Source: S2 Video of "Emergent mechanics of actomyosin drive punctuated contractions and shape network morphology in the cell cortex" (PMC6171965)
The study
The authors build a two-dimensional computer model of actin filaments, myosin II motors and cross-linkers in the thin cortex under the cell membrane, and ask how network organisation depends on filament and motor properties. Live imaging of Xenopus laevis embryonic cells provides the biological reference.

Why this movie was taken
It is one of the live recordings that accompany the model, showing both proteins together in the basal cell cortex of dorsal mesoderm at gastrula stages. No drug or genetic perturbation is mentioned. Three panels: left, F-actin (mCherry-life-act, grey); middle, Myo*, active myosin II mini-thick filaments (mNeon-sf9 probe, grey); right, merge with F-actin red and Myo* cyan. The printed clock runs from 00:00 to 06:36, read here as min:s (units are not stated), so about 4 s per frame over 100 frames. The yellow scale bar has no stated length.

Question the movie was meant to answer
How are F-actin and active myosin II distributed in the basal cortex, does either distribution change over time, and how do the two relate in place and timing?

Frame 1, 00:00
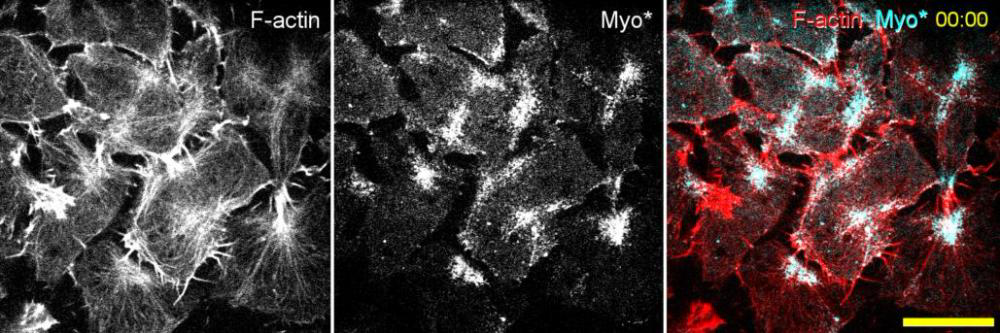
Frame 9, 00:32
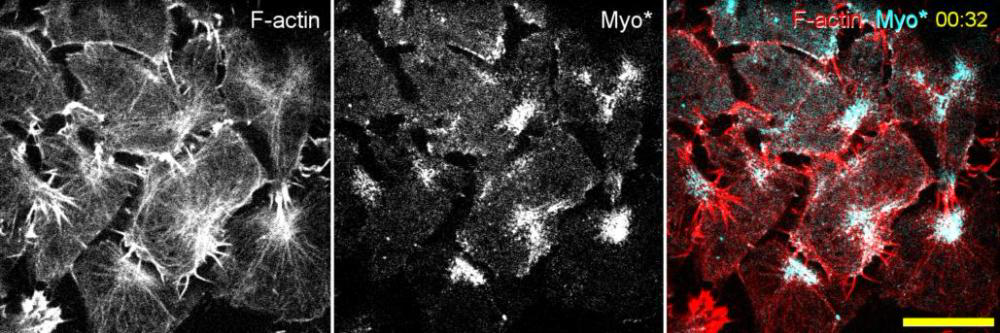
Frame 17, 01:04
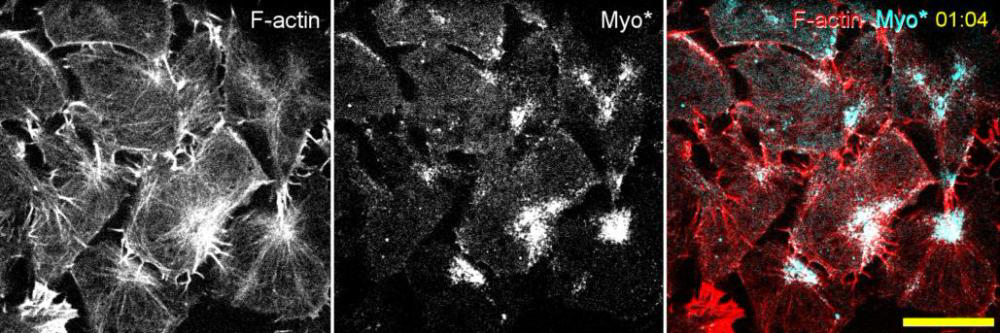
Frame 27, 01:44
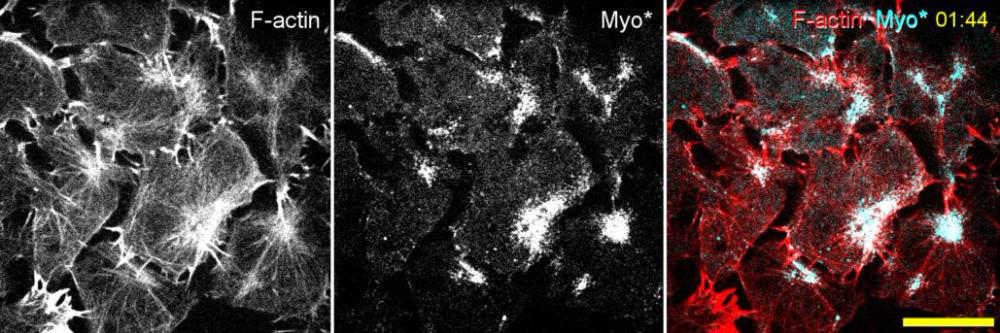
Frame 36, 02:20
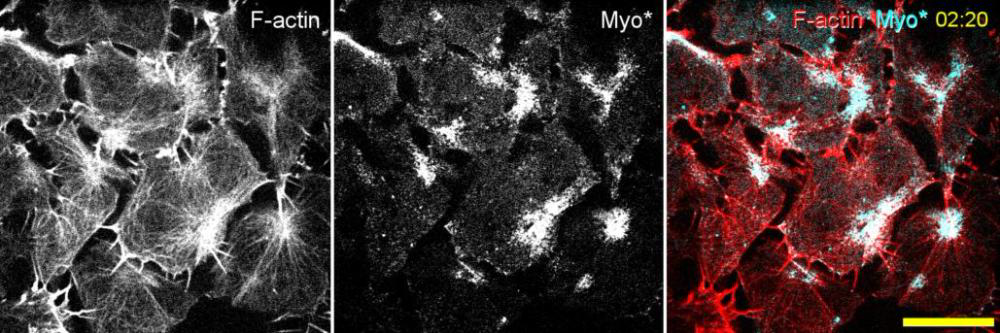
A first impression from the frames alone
Foci pass from actin-rich to mixed to motor-rich, so local composition may report pulse age. Seen: marginal sites begin as actin bundles with scattered Myo*, become mixed, and end motor-rich as dense actin loosens (upper margin of the large cell about 02:32 to 04:28; lower margin of the upper central cell about 01:28 to 03:12). The notes measured a typical 12 s delay of Myo* behind F-actin, against about 4 s at moving edges. A lag on both rise and fall would make each pulse trace a loop in actin-motor space. Known: actin-dependent negative feedback on RhoA occurs in other pulsatile systems. Inference: motor outlasting dense actin could reflect slow mini-filament disassembly after a shared upstream signal falls, or motor-driven loss of actin. The two-dimensional network model could be asked whether it reproduces the loop without signalling.

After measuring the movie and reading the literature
Motor protein arrives late and leaves late
In one recording of frog embryo cells, pulsing patches under the membrane usually build up actin first and active myosin some 5 to 14 seconds later, so a patch goes from actin-rich to myosin-rich; the source paper already states and plots this for one patch of this movie.

Cells of the frog gastrula pull on themselves with transient patches of actin and myosin. The first reader saw patches turn from actin-rich, through mixed, to motor-rich, and proposed that each pulse draws a loop in actin-motor space and that composition reports pulse age. The cause is untested here: one recording, no signal reporter, no perturbation, no swapped probes.

The sequence itself is real. At the upper margin of the large cell F-actin peaks near frame 55 and active myosin near frame 67; at nearly equal actin the myosin-to-actin ratio is 0.27 on the way up and 0.94 on the way down. The other named site behaves the same way, and the colour change is visible by eye. Loops are actin-first in 25 of 31 foci. The strongest test compares myosin at matched actin: it is higher while actin is falling at 93% of 143 nearly unclipped grid points and in 27 of 27 tiles, against 61% for mismatched pairs and 46% with myosin reversed in time.

Several measurements limit this. Six of 31 foci loop the other way, and small windows give only 27 of 40. The lag is 13-14 s in raw traces but 5-7 s from rates of change at the same windows, and is shorter in the least clipped foci. Sequential acquisition could therefore supply part of it; a one-frame shift control was not run. The fall lag is not secure by itself in less clipped foci (9 of 14). The longer lag on the rise is reproduced by clipping two equally lagged curves. Composition is not an absolute clock: one focus keeps a high ratio for about four minutes, and peak ratios range from 0.90 to 1.27. It marks phase only within a pulsing patch.

A shared upstream signal with slower myosin filament turnover is my preferred reading, but motor-driven actin loss and slow probe binding remain open. In the standard simulation motors do not lag filaments (20 of 70 points positive), but that network never dissolves, and the authors state that pulses are not emergent there.

The central point is already in the source paper. Fig 1B plots both proteins from this movie at one of the named sites, and its legend says myosin lags both accumulation and dissociation of F-actin. A loop follows directly from that curve. Composition loops are also published for cortical condensates. What is left is field-wide confirmation in one movie, not a new finding.

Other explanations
1. Sequential acquisition. For: mode unknown; rate-of-change lag of 1.35-1.8 frames is not far above one frame; shift control not run. Against: raw lag 3.3-3.6 frames; 66-74% of foci exceed one frame even by rate of change; panels align. About 7% as the whole cause.
2. Display clipping. For: it reproduces the rise/fall asymmetry and lag grows with clipping. Against: loop persists with <1% clipped pixels, 27 of 27 tiles. About 3% for the loop, 65% for the asymmetry.
3. Probe kinetics (slow sf9, fast Lifeact). For: would delay both rise and fall. Against: nothing in this movie; needs swapped or tagged-myosin probes. About 15%.
4. Adjacent actin-rich protrusions or flow through the window. For: protrusions abut the upper margin; smallest windows are least consistent. Against: order holds at sigma 8. No motion-corrected test was run. About 10% as a contributor.
5. Motor-driven loss of actin rather than shared signalling. For: actin falls while Myo* is high. Against: not separable without perturbation. About 25%.
6. Network mechanics without signalling. Against: in S3 motors do not lag filaments (median -1 sampled frame; 20 of 70 usable points positive, 23 of 93 discarded); authors say pulses are not emergent. Not a fair pulse test, as S3 never dissolves. About 10%.

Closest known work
Nearest: PMC6171965 (source; passages opened): same movie, same order, lag on both accumulation and dissociation. Left as new: field-wide counts and a matched-actin, low-clipping test only.
PMC9477739 (passages opened): C. elegans oocyte condensates loop in WSP-1/F-actin space; WSP-1 precedes F-actin in growth and loss, and stoichiometry rises with time. Same idea, different proteins and structure.
PMC5354522 (passages opened): phase-plane analysis of RhoA/myosin and RhoA/actin in C. elegans; RhoA-myosin correlation peaks at zero offset. No actin-myosin loop in passages read.
PMC9000090 (passages opened): model; says F-actin and myosin time courses in C. elegans RhoA pulses are 'remarkably similar', a contrast with the lag here.
PMC5865161 (passages opened): Drosophila basal oscillation, ROCK before myosin by about 1 min.
PMC6279378 (Michaux et al.): not in the open collection, unchecked.

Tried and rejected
Rise/fall asymmetry as biology: rejected, since clipping alone reproduces it. A fixed 12 s delay: not method-independent; rate-of-change lag is 3-7 s depending on window. Small windows (sigma 2) less consistent: 27 of 40 loops actin-first. Six of 31 foci looped the other way at sigma 4. Absolute Myo*/F as an age clock: rejected. Simulation S3: no motor lag, but it condenses once and does not dissolve, so not a fair pulse test. Not run: one-frame shift control, motion-corrected traces. Failed scripts 1 and 9 were rerun; a check was empty.

